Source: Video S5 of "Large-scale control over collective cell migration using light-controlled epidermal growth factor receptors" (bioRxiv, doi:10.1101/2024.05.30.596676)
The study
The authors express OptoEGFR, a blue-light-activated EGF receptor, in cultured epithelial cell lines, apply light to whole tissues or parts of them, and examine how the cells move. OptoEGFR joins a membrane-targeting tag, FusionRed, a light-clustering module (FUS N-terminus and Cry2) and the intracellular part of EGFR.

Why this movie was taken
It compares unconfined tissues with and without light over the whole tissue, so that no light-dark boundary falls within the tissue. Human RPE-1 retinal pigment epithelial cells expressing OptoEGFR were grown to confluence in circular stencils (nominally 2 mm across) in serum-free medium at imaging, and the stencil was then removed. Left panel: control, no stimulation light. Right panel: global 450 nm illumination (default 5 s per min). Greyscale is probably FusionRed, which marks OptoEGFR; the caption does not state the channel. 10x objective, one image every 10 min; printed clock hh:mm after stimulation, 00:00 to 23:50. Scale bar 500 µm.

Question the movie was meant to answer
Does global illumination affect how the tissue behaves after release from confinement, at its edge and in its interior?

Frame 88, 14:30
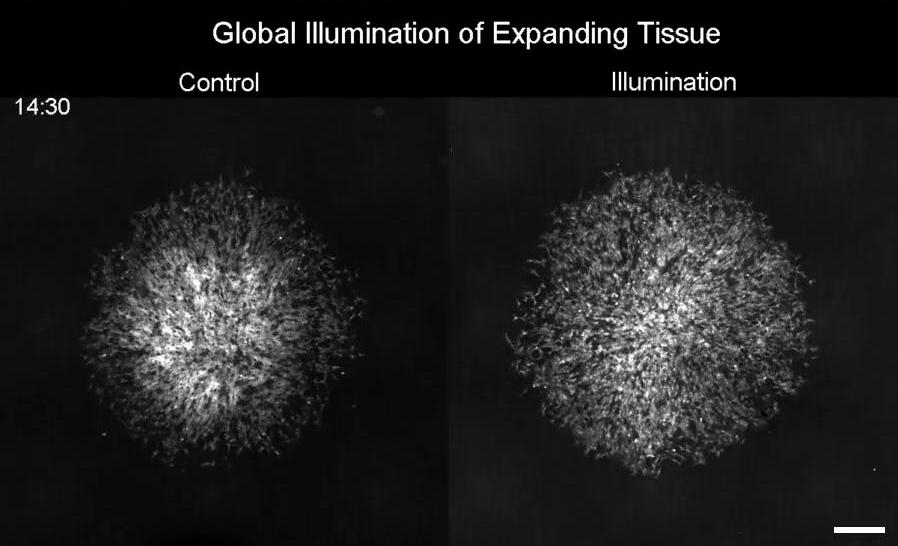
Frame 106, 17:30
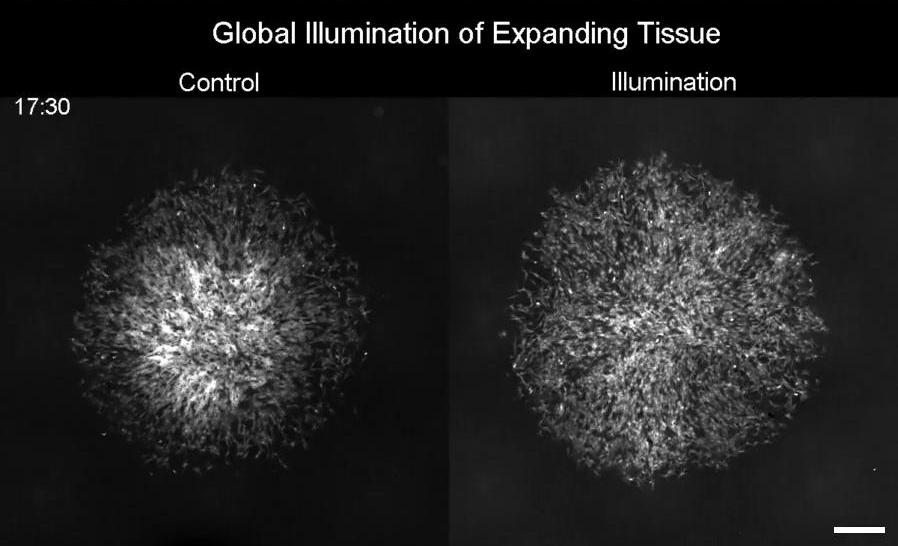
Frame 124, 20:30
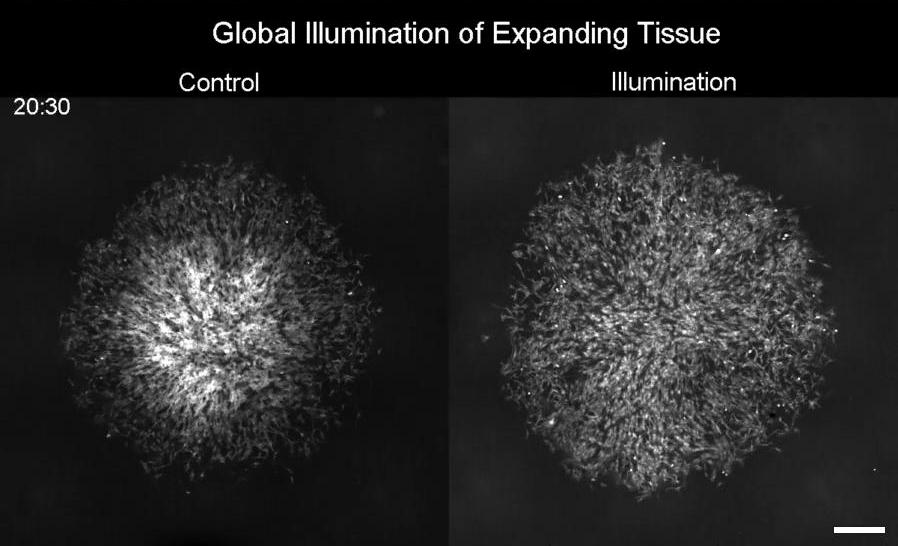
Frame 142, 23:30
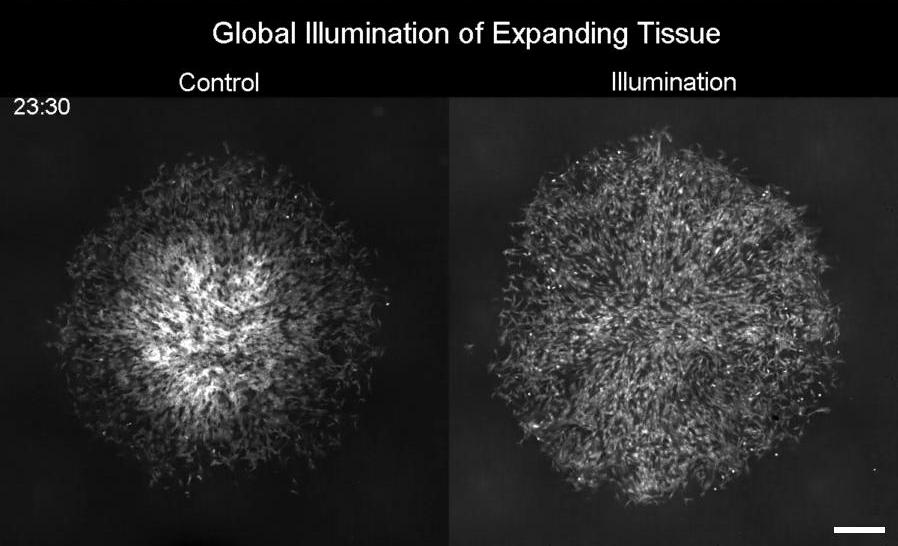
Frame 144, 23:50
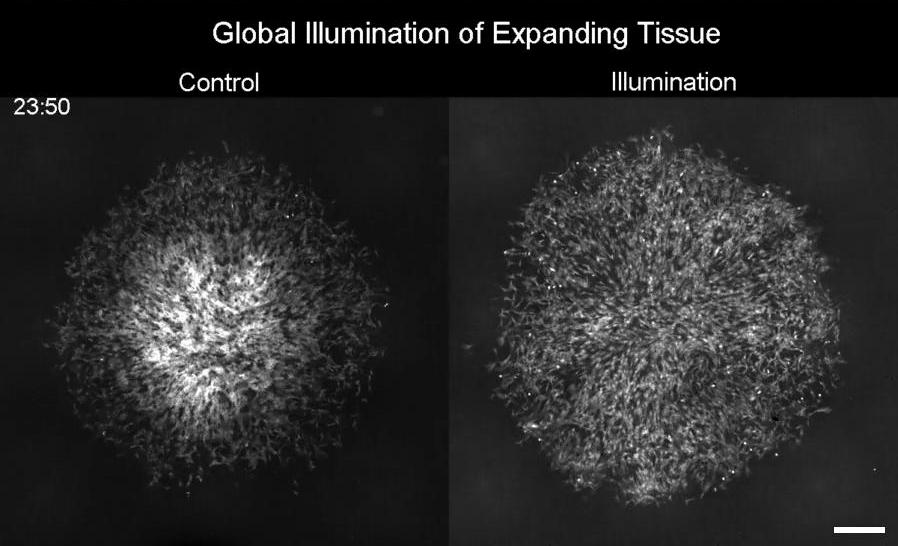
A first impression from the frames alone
A cross of brighter, differently oriented cells, with rim bulges at the ends of one arm, forms under supposedly uniform light. Seen: from about 13:30 the illuminated tissue is not simply radial. A brighter band runs across the middle and another runs from pole to pole, with dimmer wedges between them (clear at 15:30-23:50). Cells in each band tend to lie along it, and the rim bulges at both poles of the vertical arm. The control shows no comparable bright cross, only a faint straight horizontal line on one side at about 08:50-10:10. Inference: the arms follow the camera axes and cross close to the panel centre, so stitching or uneven field illumination is a strong suspect. Rim bulges and cell alignment would not follow from brightness blending alone. If blue light was delivered tile by tile, overlap zones could have received extra light, making strips of more active EGFR and hidden dose boundaries in a sheet meant to have none. Alternatively, cell streams organised themselves into four lobes. The notes treat this interior as even, so the pattern is unexplained.

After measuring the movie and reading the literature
Bright cross: camera tiles plus uneven starting density
The faint bright cross in the light-treated cell sheet is best explained by brighter centres of stitched camera tiles added to uneven brightness already present at the start, because the single untreated sheet has a cross at the same angle and cells neither turn nor, late on, flow towards the arms.

A disc of RPE-1 cells carrying a light-activated EGF receptor spreads faster under blue light. Late in the one lit tissue shown, a faint bright cross appears. Were hidden light bands present in a sheet meant to be evenly lit?

Some tests cannot be run: there are no raw tiles, flat-field image, blue-light profile, nuclear channel or replicates.

The cross is there but weak. With the radial profile removed, its arms exceed the wedges by 0.13 log units at frame 141, mostly in the vertical arm; the horizontal arm appears only after about frame 94. The one dark tissue has a cross at the same angle, 0.08 units, masked by its bright core. The claim that the control lacks it fails.

Both panels carry a lattice of bright spots 1.65 mm apart, the centres of stitched camera tiles. The arms run along tile centres; seams, where overlapping exposures would fall, lie elsewhere. The lattice is strong in three of three Video S4 dishes, one of them unlit, and its shading applied here predicts a larger cross than is seen in both tissues. Such vignetting is well known.

Shading is not the whole story. Angular brightness late in the lit tissue still matches frame 2 (r=0.81, best of 120 rotations). Together, initial pattern and shading explain 58% of lit angular variance at frame 141, against 35% for the initial pattern alone (71% and 57% in the dark). The true grid position ranks 1-4 of 32-40 shifted grids in lit frames 94-141, but the shading weight is only fourth or fifth of 30 rotations there. About 40% is unexplained. Whether the initial pattern is cell density or receptor level is untested.

Cells do not tilt towards the arms (-2.9 +- 2.6 deg), while the same measure finds 9-26 deg towards the real light bars of S9. Late flow is not towards the arms, although S9 gives 4-7 um/h. Against this reading, flow towards the arms was weakly positive early (1.9 +- 0.9 um/h) and early radial speed had a four-fold part; both faded before the cross was clear. Small pole bumps, 40-75 um, form the strongest opposite pair in lit frames 94-144, but overall rim roughness equals the control's.

Late in the lit tissue, spreading is also about 3 um/h faster vertically. That is one tissue, and not explained.

Figure 3A appears to show the same tissue, uncommented; its plots average over angle. The passages read describe no flat-field step, and Fig S2 gives no beam profile. The uneven-field suspicion is supported; overlap light and four lobes are not.

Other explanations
1. Extra blue light in tile overlaps. Overlaps would lie on seams, not arms; the dark tissue has the cross; no late flow to the arms though S9 shows the method sees it. Blue came from the transmitted lamp, imaging in RFP. About 3%. A smooth centre-peaked dose is NOT excluded.
2. Self-organised four-lobed streams. For: weak early flow to the axes (1.92+-0.88) and early four-fold radial speed in the lit tissue (2.61+-0.86, 2.32+-1.02 um/h). Against: these vanish late (-0.24+-1.53, 1.32+-0.99) when the cross is clear; no tilt; cross aligned with camera axes in 2 of 2 tissues. About 7%.
3. Seam or blending defect as such: arms are off the seams; rejected. The reader's broader 'uneven field' suspicion is supported.
4. Real two-fold vertical faster spreading in the lit tissue: excess -3.46+-1.38 and -2.92+-0.96 um/h on 27 and 20 late; dark 0.44+-0.71 and 0.65+-0.54; rim two-fold 3.7 px at 90 deg. Absent before frame 81 (-0.21+-1.23, -0.14+-1.04). One tissue; about 45% biological.

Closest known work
Nearest, opened in passages: PMC11990085 (VISTAmap), grid-like vignetting in stitched tiles; same artefact, different microscope, no migration. PMC5472168 (BaSiC), uneven field in mosaics and time-lapse can mislead biology; same cause. PMC7498264 (freely expanding MDCK circles): same type of assay without light, dense core and early rim fingers; no four-fold cross in the passages read. PMC8478414 (abstract only): radial alignment in confined fibroblast discs. Left as new: nothing established; only the unreplicated vertical speed bias.

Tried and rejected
First rim segmentation by brightness gave a strong four-fold rim in the CONTROL (8-11 px): dim rim under-segmented; a texture mask left 0.6-1.6 px. Automatic grid fit in a check picked wrong sign or phase; its shading test was discarded and peaks located directly. Free-pitch fit failed. Early shade coefficients unstable (beta above 1.5), not used. First orientation estimate was dominated by bright cells, replaced. Shading as the main or sole cause of the cross: withdrawn after a check, since the initial pattern explains more angular variance. S4 as orientation control was inconclusive (radial order 0.065-0.067 around light spots, -0.021 unlit).

